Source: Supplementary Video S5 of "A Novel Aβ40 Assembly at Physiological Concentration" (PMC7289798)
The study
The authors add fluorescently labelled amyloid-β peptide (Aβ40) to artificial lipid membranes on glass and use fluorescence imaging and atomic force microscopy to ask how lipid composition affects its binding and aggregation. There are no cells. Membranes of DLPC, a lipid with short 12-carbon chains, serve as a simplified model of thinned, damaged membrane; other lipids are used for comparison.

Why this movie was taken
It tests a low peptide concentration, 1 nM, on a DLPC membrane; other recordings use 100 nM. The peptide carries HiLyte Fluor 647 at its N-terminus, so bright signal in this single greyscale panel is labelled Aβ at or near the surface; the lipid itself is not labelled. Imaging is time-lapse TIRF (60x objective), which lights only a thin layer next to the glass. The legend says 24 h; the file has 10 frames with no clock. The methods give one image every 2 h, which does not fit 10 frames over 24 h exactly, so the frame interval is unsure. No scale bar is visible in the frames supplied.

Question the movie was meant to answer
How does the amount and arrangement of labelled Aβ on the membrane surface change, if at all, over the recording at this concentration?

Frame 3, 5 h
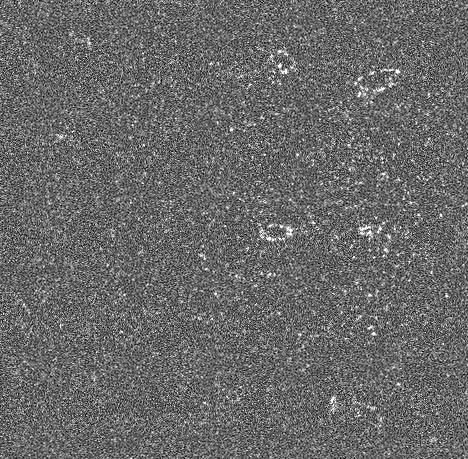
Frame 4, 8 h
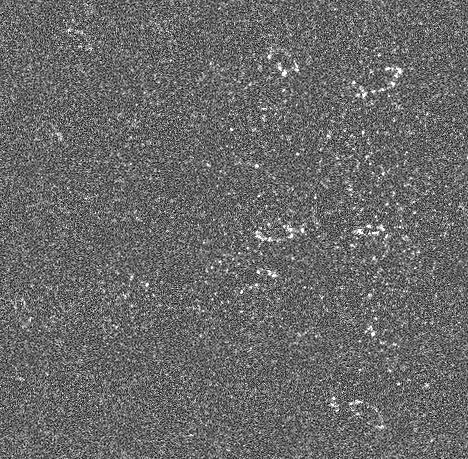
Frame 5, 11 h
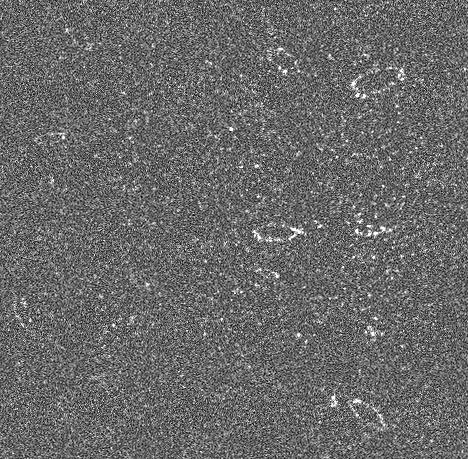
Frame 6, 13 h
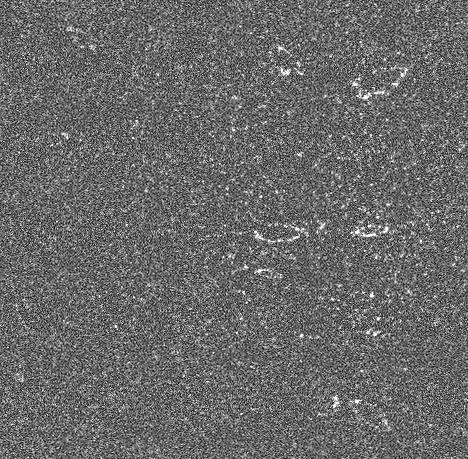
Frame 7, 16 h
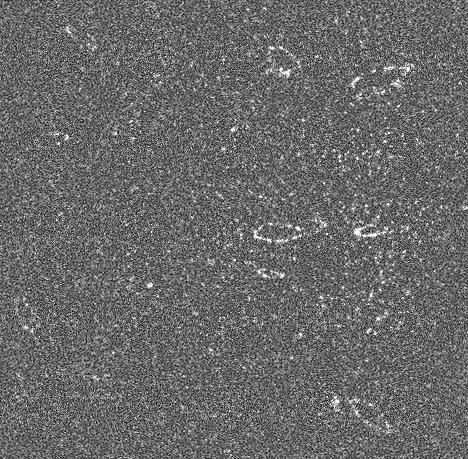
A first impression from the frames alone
Closed Aβ outlines enlarge at 1 nM while their interiors stay dim. The frames show labelled Aβ tracing closed, beaded outlines that are clearly larger at 24 h than at 5 h, on sites that keep their places. The interiors never become brighter than the surrounding membrane. Aβ40 at 1 nM is not expected to aggregate readily in solution, and a growing plaque should fill in rather than leave a dim centre. Inference: Aβ marks the moving edge of a spreading hole, thinned domain or bilayer patch, or closed chains of small aggregates lengthen by insertion. The lipid is unlabelled, so these cannot be separated, and it is unknown whether the peptide drives the expansion or only reports it.

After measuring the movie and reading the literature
Alzheimer's-peptide loops widen as outlines move
At a very low dose of amyloid-beta, beaded loops of labelled peptide on a thin-lipid membrane grow over about a day, and in the two clearest loops the outline itself moves outward, leaving its old position empty and the centre unfilled; the paper already reports growing peptide loops at membrane edges.

Whether these outlines are membrane edges, and whether Abeta moves them, cannot be tested here: the lipid is unlabelled, and there is no peptide-free time-lapse or AFM of the same loops. What can be tested is whether the loops enlarge, whether they fill, and whether old outlines persist.

They enlarge. Four of four fitted loops grow or lengthen between frames 3 and 10: the central perimeter from 78 to 114 px and the upper-right from 99 to 143 px. A fit-free size measure agrees, although the narrow loop gains little. Frame-to-frame shift is at most 2 px from frame 2, and synthetic static ellipses brightened 3.5-fold gained only about 2 px in fitted semi-axis, against 8.5 px measured in the central oval. The reader's lower-right site is an open arc, judged by eye. No sustained filling is seen in three of three measurable interiors, although upper left is brighter inside in frame 10 and sharpening may exaggerate the dim centres.

In two of four loops the outline itself moves. Read in frames not used for fitting, the old central position falls from 56 to -10 while the new one rises from 15 to 45; upper right gives 42 to 3 and 5 to 24. Upper left is mixed: one pair of frames leaves the old outline bright. The narrow loop cannot be tested. So plaque-like growth from a fixed rim is unlikely for the two clear loops. A necklace lengthening by insertion is not excluded, because it would also leave its old position and because rim signal rises in three of four loops.

At 100 nM (S2) at least two rings visibly enlarge, then open and fade. In cholesterol-doped DLPC (S3) outlines move but at least one shrinks. BTLE (S1) shows none in the frames viewed. Outward growth is thus seen in one of three other movies.

The source paper already holds most of this: the S5 legend mentions growth, Fig 2g plots growth and shrinkage at 100 nM, AFM places oligomers at patch edges, and Figs 6 and S7 draw that model. Nearest outside work opened is Pep-1 at patch and hole rims. What is left as new is small: sizes at 1 nM, and the vacated outline in two of four loops.

The best reading is a moving membrane edge decorated by exchanging Abeta (about 75%, inferred). Hole, domain or patch, and driver or reporter, remain open. The finding is real but largely in the paper.

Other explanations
1. A self-supporting Abeta necklace lengthening by insertion. About 15%. For: 3 of 4 rim sums rise, and a lengthening ring would also leave its old position, so the vacated-outline test does not exclude it. Against: central rim sum is flat while perimeter grows 46% (1 of 4); S2 rings open and fade; the paper finds separate, exchanging small oligomers.
2. Outward deposition on a fixed structure (plaque-like). Under 5%. Against: old outlines empty in 2 of 4, and no sustained filling in 3 of 3. The upper-left loop is not decisive.
3. Drift, focus, brightening or display making static loops look larger. About 3%. Against: small shift, stable noise, about 2 px bias in the synthetic test, fit-free growth. Focus was not measured independently; the Methods report a focus-lock system.
4. Hole versus domain versus raised patch, within the moving-edge reading: cannot tell. AFM and the authors' drawings favour multilayer patches. An S2 ring that appears at a blank site and expands also fits a nucleating hole or domain. Dark areas in the last S2 frame fall inside former loops in 2 of 3 (99%, 91%; third 36%, with a threshold that caught dim background) and cover only 14-34% of the swept area.

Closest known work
Nearest: PMC7289798 (opened; the source). Same: Abeta40 loops on DLPC, edge binding, growth and shrinkage at 100 nM, formation and 'growth' at 1 nM. Left as new: only per-loop sizes at 1 nM and the vacated-outline result in 2 of 4 loops.
PMC12735085 (opened, passages; Pep-1 by AFM). Same: peptide gathers at patch and hole rims, holes expand. Differs: other peptide, micromolar dose, nanoscale, disruptive.
PMC8465339 (opened, passages; antimicrobial peptides by AFM). Same: defects in supported bilayers expand with time. Differs: no labelled rim, micromolar peptide.
PMC7036922 (opened, passages; Abeta42 at 10 nM on POPC/POPS). Same: on-membrane aggregation at low nanomolar dose. Differs: scattered aggregates, defects unchanged, no damage.
PMC6037701 and PMC5696365 (not opened, search abstracts only). Same: proteins acting at free edges of supported membranes. Differs: annexins.

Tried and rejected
Unconstrained ellipse fit collapsed onto single arcs; replaced by a constrained fit. First vacated-outline test read the same frames used to fit, which risks regression to the mean; repeated in held-out frames, holding in central and upper right, mixed in upper left, untestable in narrow. Conserved rim signal: held in 1 of 4, dropped. Persistent puncta brighten 427 to 703 over frames 3-10, but were selected on the mean image, so a weak bleaching control. Row-threshold tip positions were noisy; not used. Automatic S2 segmentation split broken loops; areas not quoted. S2 sweeping of puncta: survival similar inside and outside (18/52 against 146/352), density drop confounded by the rim mask; no conclusion.

